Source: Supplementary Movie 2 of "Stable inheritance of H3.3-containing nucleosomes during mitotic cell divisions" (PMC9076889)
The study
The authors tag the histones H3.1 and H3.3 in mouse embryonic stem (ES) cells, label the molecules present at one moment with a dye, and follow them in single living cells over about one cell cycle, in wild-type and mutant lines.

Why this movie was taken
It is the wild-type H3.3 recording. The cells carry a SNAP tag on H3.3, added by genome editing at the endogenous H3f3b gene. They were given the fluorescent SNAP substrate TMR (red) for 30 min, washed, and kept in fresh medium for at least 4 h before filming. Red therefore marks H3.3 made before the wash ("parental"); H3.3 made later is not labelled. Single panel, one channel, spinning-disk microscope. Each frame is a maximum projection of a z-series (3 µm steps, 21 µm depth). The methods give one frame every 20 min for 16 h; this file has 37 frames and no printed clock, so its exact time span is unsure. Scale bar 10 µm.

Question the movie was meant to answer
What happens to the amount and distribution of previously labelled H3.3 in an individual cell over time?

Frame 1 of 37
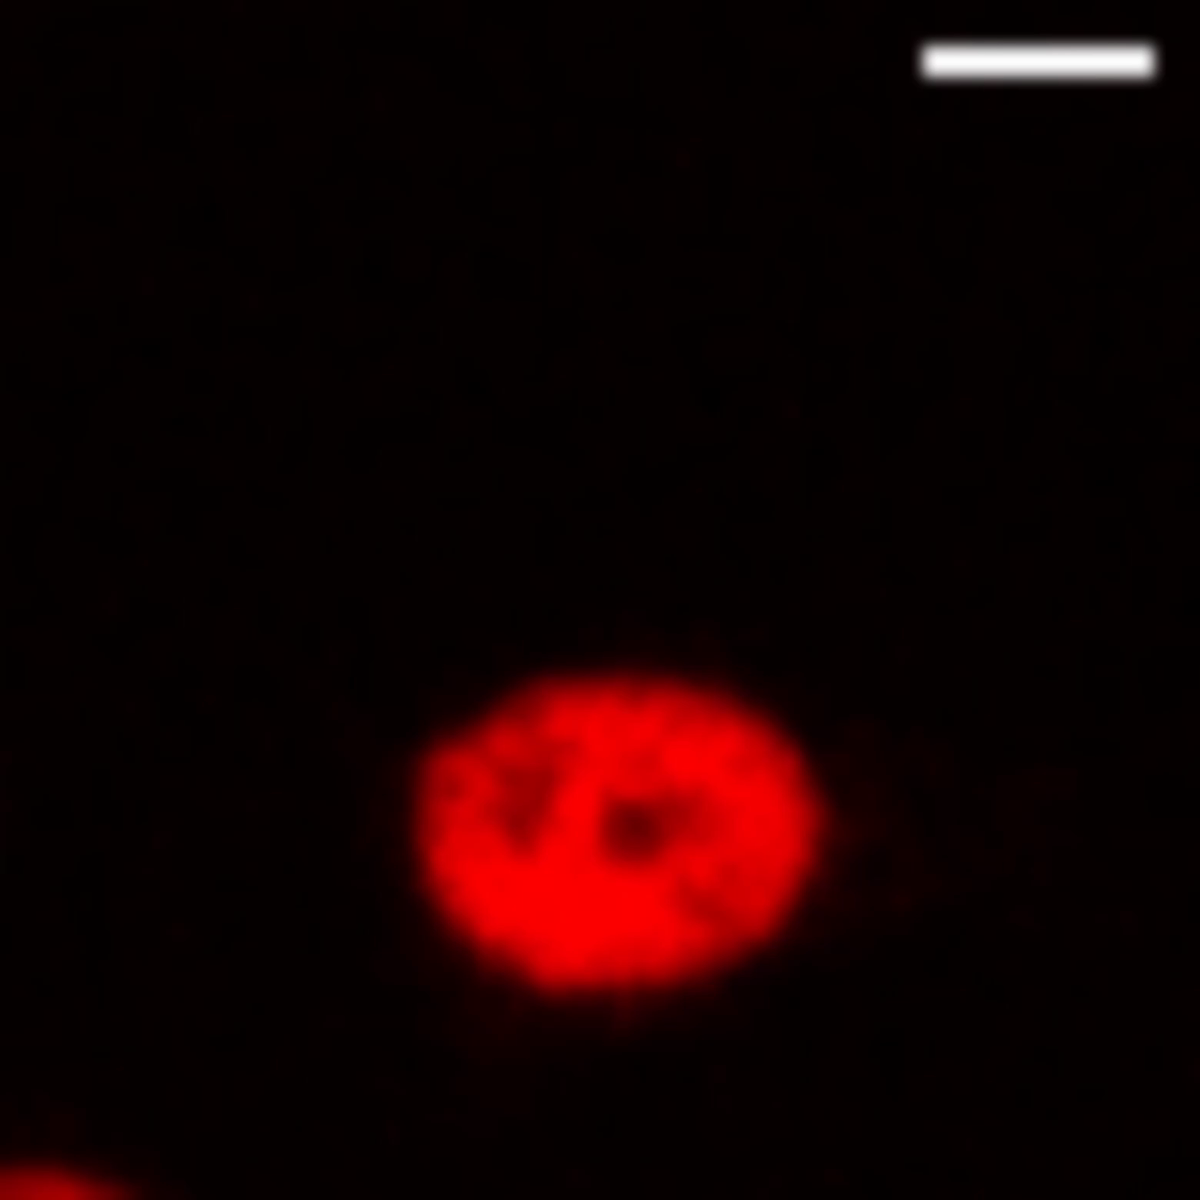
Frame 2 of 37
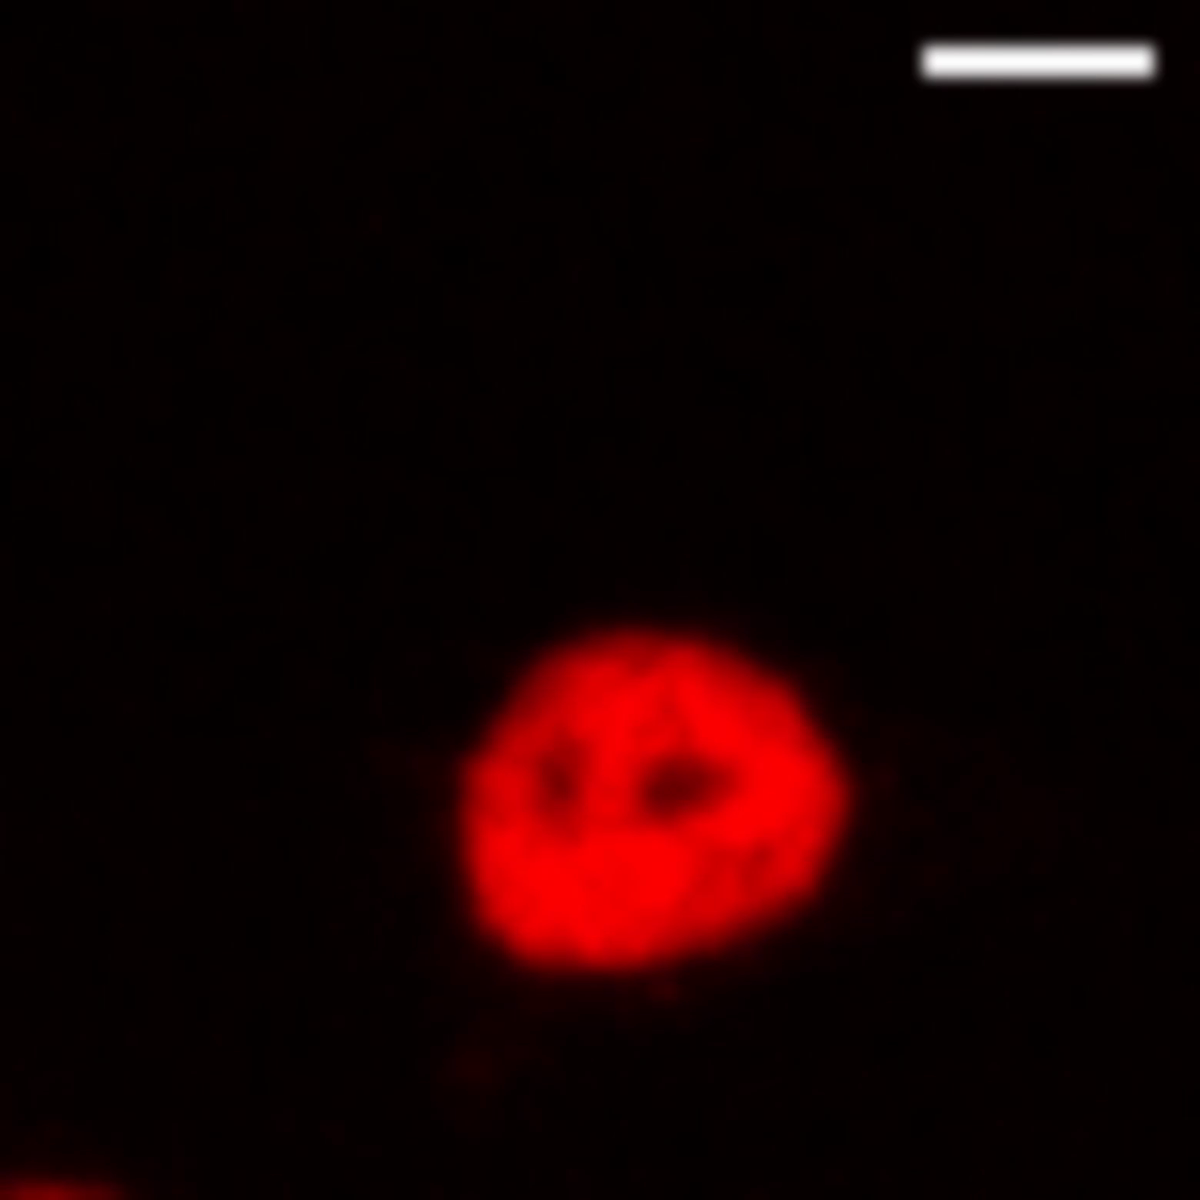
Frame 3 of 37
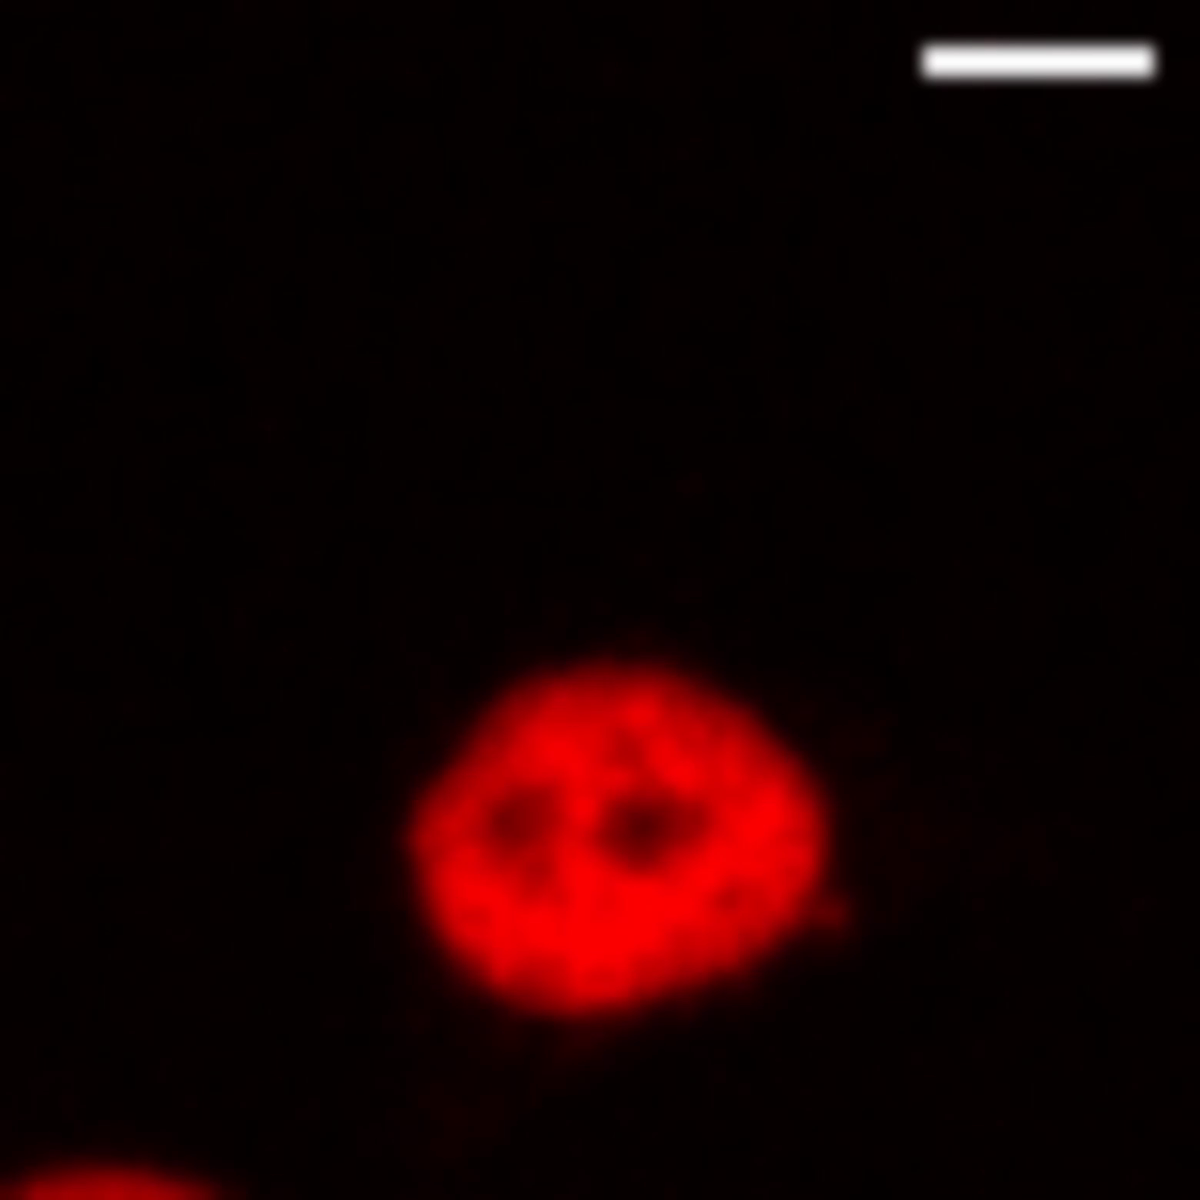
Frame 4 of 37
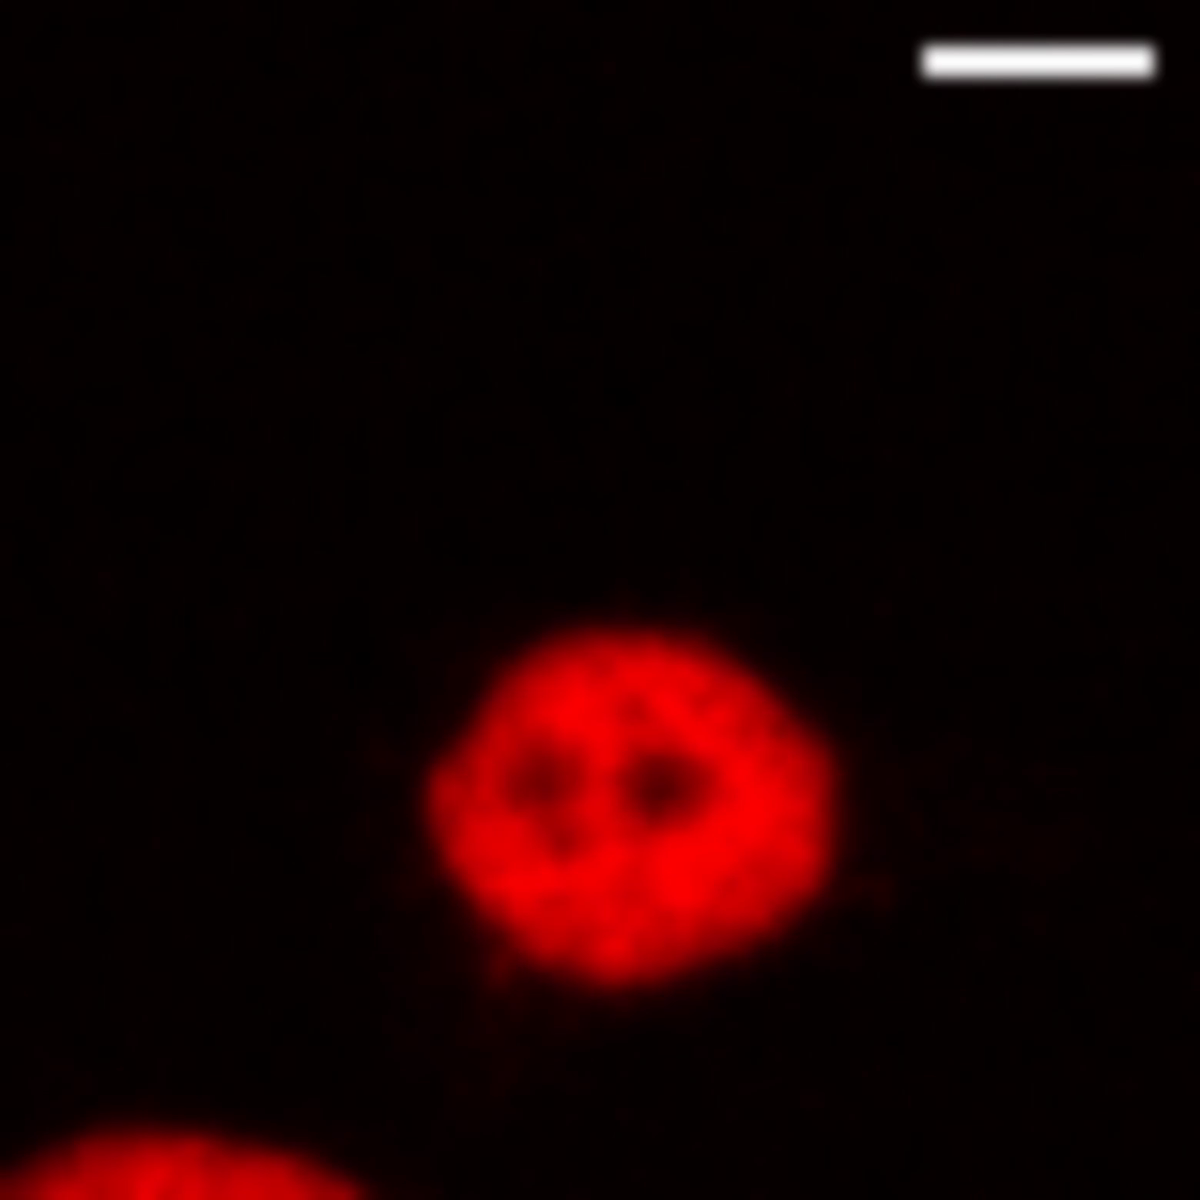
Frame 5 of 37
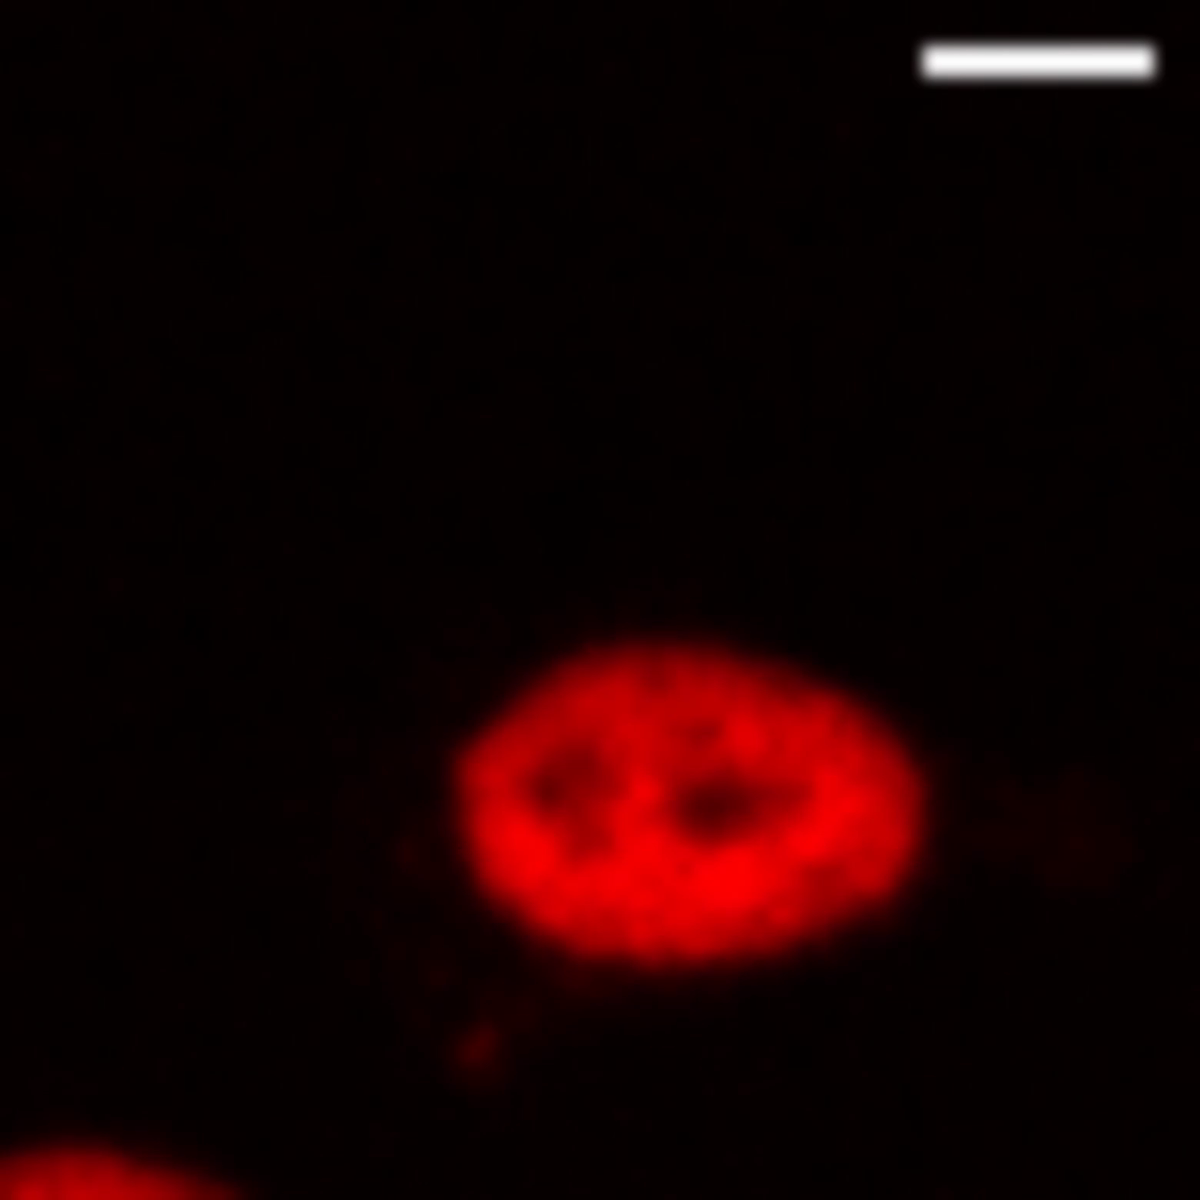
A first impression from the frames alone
Parental H3.3 stays almost constant while the nucleus outgrows it, with no step of loss anywhere in interphase. Earlier measurements show projected area rising about 1.6-fold between frames 1 and 29, mean TMR-H3.3 falling to about 0.65, and the area-summed signal staying within a few percent. H3.3 is known to turn over quickly at active regulatory elements, so one might expect steady loss. The likely inference is that the fast-exchanging molecules left during the chase of at least 4 h, so the film follows a long-lived chromatin pool that also survives the probable S phase. Display saturation in the first frames hides some early signal, so an early loss could be masked.

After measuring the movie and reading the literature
Old histone H3.3 stays while nucleus grows
In one mouse stem cell followed for about 10 hours before it divides, dye-marked old histone H3.3 is spread thinner as the nucleus widens but its total signal falls by only about 2-3%, which is the main conclusion of the paper the movie comes from.

The nucleus in this film widens while its old, dye-marked H3.3 is spread thinner, and the total barely changes. That holds for the one cell tracked: area rises 1.42-fold, mean signal falls to 0.69, and the sum ends at 0.98. The reader's 1.6-fold and 0.65 come from a half-maximum outline. There is a steady drift of -0.28 % per hour. The largest step is -1.1%, no more than noise, and artificial steps of 2-10% are found. Clipping costs under 2%.

Raw summed stacks, a bleaching control, an S-phase marker in this film and films begun straight after the pulse are all needed and all missing. The measure is the sum of a maximum projection, and it drops about 30% in metaphase and recovers in the daughters.

Other cells agree only loosely. Three of three other wild-type H3.3 films stay within 10% (1.07, 0.92, 0.91) but none within 5%; H3.1 ends at 1.02 and a double transfer mutant at 0.88. The absence of a step does not carry over: best-fit jumps are -3.3, -4.7 and +6.6% in those three films, and jumps upward show how far the measure itself wanders. One film can neither prove percent-level constancy nor separate mutant from wild type.

Survival of old H3.3 through the cycle is nevertheless well supported, and it is the paper's title claim. Fig. 1d appears to show this same cell. G2 equals G1/S in 66, 74, 61 and 79 wild-type cells in four data sets, with single cells scattering much as my movies do.

The reader's second claim, that fast-exchanging molecules had left during the chase, is untested. A whole-nucleus sum cannot see exchange if freed label stays or is put back. The relative profile around transcription start sites is the same at 0, 5 and 11 h (Fig. 6d), so there is no sign of selective early loss, though a small or very fast pool is possible.

The tension with H3.3 turnover is discussed in print too: a referee raised the 24 h half-life, and the authors contrast HeLa studies and concede that local loss may be too small to see. The HeLa work reports loss beyond dilution; ES cell work finds fast turnover at distal regulatory sites.

Only the continuous trace of one cell is new. I score this as already in the source paper and of low interest.

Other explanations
1. Slow real loss hidden by the projection: about 10%. The sum goes roughly as amount over nuclear height. Isotropic growth with 1.42-fold area would cut it by about 16% without loss; it fell 2% (inference). H3.1 behaves alike (slope -0.93, sum 1.02). Not excluded.
2. Early loss masked by clipping, above 5%: about 3%. Simulated cost at most 1.7%; unclipped frames 8-32 give the same slope.
3. Per-frame contrast or laser compensation: about 2%. Brightness falls through the film and metaphase clips.
4. The small drift: bleaching or exchange loss. Cannot be separated; the authors say the same of their own small loss.
5. A fast pool left in the chase and a long-lived one remained (the reader's inference): about 20%, untested. It can be true together with the best explanation. Local reuse, or loss too small to see, fits as well. HIRA knock-out leaves G2 equal to G1/S (n = 69, p = 0.63), while Daxx knock-out gives a small drop (n = 87, p < 0.0001); neither tests the early chase.

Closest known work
Nearest: PMC9076889 (source, opened): same cells, apparently the same film, same conclusion; it plots G1/S, G2 and next G1 instead of every frame. Left as new: only the continuous trace of one cell with no step.
PMC6085313 (opened): HeLa H3.3- and H3.1-SNAP, chase 0, 24, 48 h, fixed and pre-extracted. Both lost faster than division dilution, H3.3 more than H3.1 from 0 to 24 h. Differs: population, other cell type, no within-cycle following, opposite sign.
PMC4297464 (opened): mouse ES cells, Tet-off HA-H3.3, dissociation over 6 h; fast at distal regulatory sites, slow in heterochromatin. Measures loci, not the whole nucleus.
PMC10293259 (opened): ES cell exchange sensors; H3.3 exchange scales with transcription, little in heterochromatin and repeats.
PMC3983652 (not opened, search hit): H3.3 turnover categories.

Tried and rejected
Clipping as cause of flatness: rejected by simulation and by frames 8-32. Threshold: the sum is stable at three outlines, the area growth is not. Shape change: change in sum against change in area has slope -0.01 (p = 0.93) here, but 0.39 in Movie 10, 0.30 in Movie 15, 0.17 in Movie 16 and 0.15 in the H3.1 movie, so spreading disturbs the sum in other cells. Generalising the no-step claim: tried on five more movies and dropped. Movie 15 alone as a mutant contrast: 0.88 is lowest, but wild-type cells reach 0.91, so dropped. The corner cell as bleaching reference: always cut by the frame edge. A first fit crashed on a print statement and was rerun.

